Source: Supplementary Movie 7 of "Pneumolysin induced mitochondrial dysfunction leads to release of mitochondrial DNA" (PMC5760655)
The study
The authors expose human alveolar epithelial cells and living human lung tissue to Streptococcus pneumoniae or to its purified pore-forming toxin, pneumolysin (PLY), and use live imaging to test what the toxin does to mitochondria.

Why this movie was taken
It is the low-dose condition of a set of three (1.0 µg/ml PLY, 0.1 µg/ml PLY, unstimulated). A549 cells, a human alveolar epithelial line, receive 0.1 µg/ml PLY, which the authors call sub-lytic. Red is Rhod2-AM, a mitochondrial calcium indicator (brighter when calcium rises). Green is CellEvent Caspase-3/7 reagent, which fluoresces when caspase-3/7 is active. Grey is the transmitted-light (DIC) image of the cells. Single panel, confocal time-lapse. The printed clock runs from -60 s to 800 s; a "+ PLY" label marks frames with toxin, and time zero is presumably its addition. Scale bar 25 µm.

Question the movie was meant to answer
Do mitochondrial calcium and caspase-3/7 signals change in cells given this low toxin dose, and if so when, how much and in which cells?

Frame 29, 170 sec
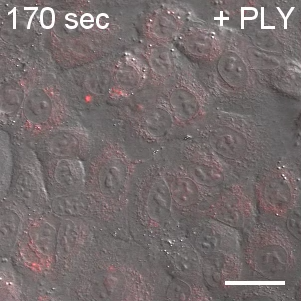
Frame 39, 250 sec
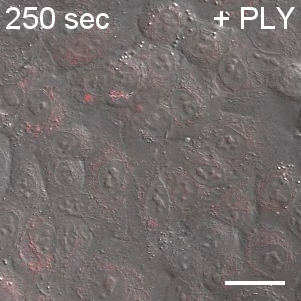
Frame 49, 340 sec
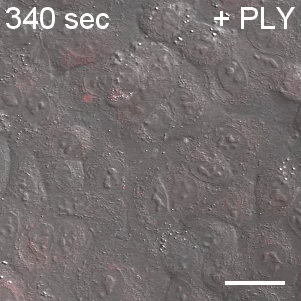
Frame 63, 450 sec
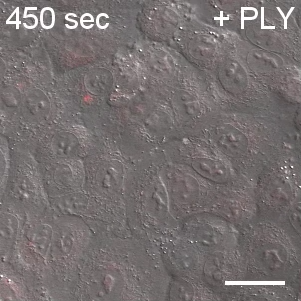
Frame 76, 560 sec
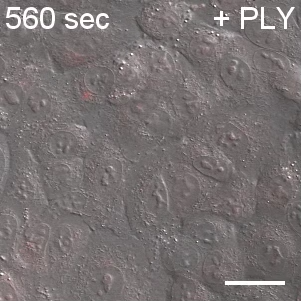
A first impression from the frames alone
Perinuclear refractile granules occupy the zone that held Rhod2 and remain as beads after Rhod2 fades. Seen: at 130-200 s a grainy Rhod2 ring surrounds this nucleus and the same zone turns granular in transmitted light. By 280-350 s most Rhod2 has gone but a chain of discrete beads still borders the nucleus, and granular cytoplasm lasts to the end. Established: calcium-loaded mitochondria can swell, round up and fragment. Inference: the beads may be mitochondria that changed shape during the load and stayed that way, separating structural injury from calcium recovery. Lysosomes, swollen ER or endocytic vesicles from repair are alternatives.

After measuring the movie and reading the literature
Grains outlast calcium dye; lasting damage unproven
In lung cells given a low dose of a pore-forming toxin, grains around the nucleus that are probably mitochondria stand out more during a brief calcium pulse and can still be seen after the calcium dye fades, but the lasting part is no larger than the drift measured in untreated cells.

The test that matters most came out against the claim. If beads are lasting damage from the toxin, late transmitted-light granularity should exceed that in untreated cells. It does not: late tiles exceed their own baseline in 25 of 36 dye-rich tiles here (+11%) and in 35 of 40 tiles of the untreated movie (+13%). Bead counts stay raised in none of the four cell regions counted, and single beads cannot be followed to the end.

What is seen is narrower. Pneumolysin lets calcium into the cell and mitochondria take some up. In the two neighbouring cells examined closely, a grainy Rhod2 rim appears by frames 24-33 and is almost gone by 48, while grey beads still border the nuclei at 36-49. Granularity dips after addition, peaks at 130-180 s, then partly falls. More than 10% above baseline at the peak are 21 of 36 dye-rich tiles, 16 of 35 dye-poor tiles and 12 of 40 untreated tiles, so the peak is real but only loosely tied to the dye. Refocus after a defocused addition frame and red leaking into the grey estimate of a compressed overlay probably add to it.

Are the grains mitochondria? Probably, for most. The paper's own Supplementary Figure 2A, at ten times the dose, shows a labelled mitochondrial network becoming round globules by 14 minutes, with round granules in transmitted light around unlabelled neighbouring nuclei. Movie 6 shows Rhod2 filaments turning to beads. At the low dose, relief texture aligns with TMRE-labelled mitochondria, but before toxin as well as after. Droplet-like granules in untreated cells are something else.

Did mitochondria change shape at the low dose? Evidence conflicts. Elongation falls in 49 of 61 tiles of Movie 10, but in only 14 of 28 of Movie 13 at the same dose, as in untreated Movie 14 (16 of 34). The dyes differ, TMRE dims, and the matching untreated TMRE movie was not opened.

The source paper reports rounding at 1 ug/ml and, at 0.1 ug/ml, calcium recovery with continuing loss of potential and delayed pore opening. Related listeriolysin O fragmentation and uncoupler spheroids make rounding ordinary. Only low-dose shape change would be new, and it is not established.

Untested: cause, calcium dependence, permeability pore, and bead-by-bead identity. A calcium- and potential-independent mitochondrial marker with transmitted light at 0.1 ug/ml, beside an untreated control, would decide it.

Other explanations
1. Refocus or slow focus drift revealing pre-existing mitochondria and granules: frame 9 defocus, similar texture and bead counts before toxin, equal late drift in the untreated movie. Against: dip at 20-40 s, peak only at 130-180 s. About 45% as sole cause, a likely contributor otherwise.
2. Red-to-grey leakage in the decoded overlay: would follow Rhod2. Against: the correlation is mostly odd (relief-like), and beads are visible at 42-49 with little red. About 5% as sole cause; probably inflates the peak.
3. Lysosomes, lipid droplets, ER or repair vesicles: highly refractile granules exist before toxin, in Movie 8 and in Supplementary Fig 2A unstimulated. About 20% for most of the beads; certain for some.
4. General cytoplasmic coarsening: low-dye tiles rise too, 28 of 35 late. Likely contributes.

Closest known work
Nearest: PMC5760655 (source, opened). Same toxin and cells; rounding with DIC and a marker at ten times the dose; at this dose calcium recovers while potential and pore measures worsen. Left as new: only the possible shape change at 0.1 ug/ml, which is not established here.
PMC7002346 (opened, passages): listeriolysin O, calcium-dependent, transient, Drp1-independent mitochondrial fragmentation during Listeria infection; no DIC beads or minutes-scale Rhod2.
PMC5762872 (opened, passages): uncoupled mitochondria shorten to spheroids without fission, within minutes; CCCP, no toxin.
PMC4755738 and PMC3210454: search abstracts only (ionomycin and mitochondrial actin/Drp1; sublytic pneumolysin and astrocyte shape).

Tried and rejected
Whole-field texture: includes noise and focus. Bead counts: no lasting rise. Bead tracking: correlation lost. Two comparison patches placed outside the rims also gained red (to about 13) and late texture SD (4.9 and 6.5), so they are not clean negatives and argue against zone specificity. Movie 10 rich/poor granularity ratio does not rise overall: 1.27-1.29 before, 1.22 at end. Noise-corrected Movie 8 granularity also rises, 3.07 to 3.33. DIC in Movie 13 is mixed with dye, so its fall was not used. My first draft called Movie 8 flat and Movie 10 a repeat; the tile counts do not support either. Movies 9, 11, 12 not opened (limit of five).

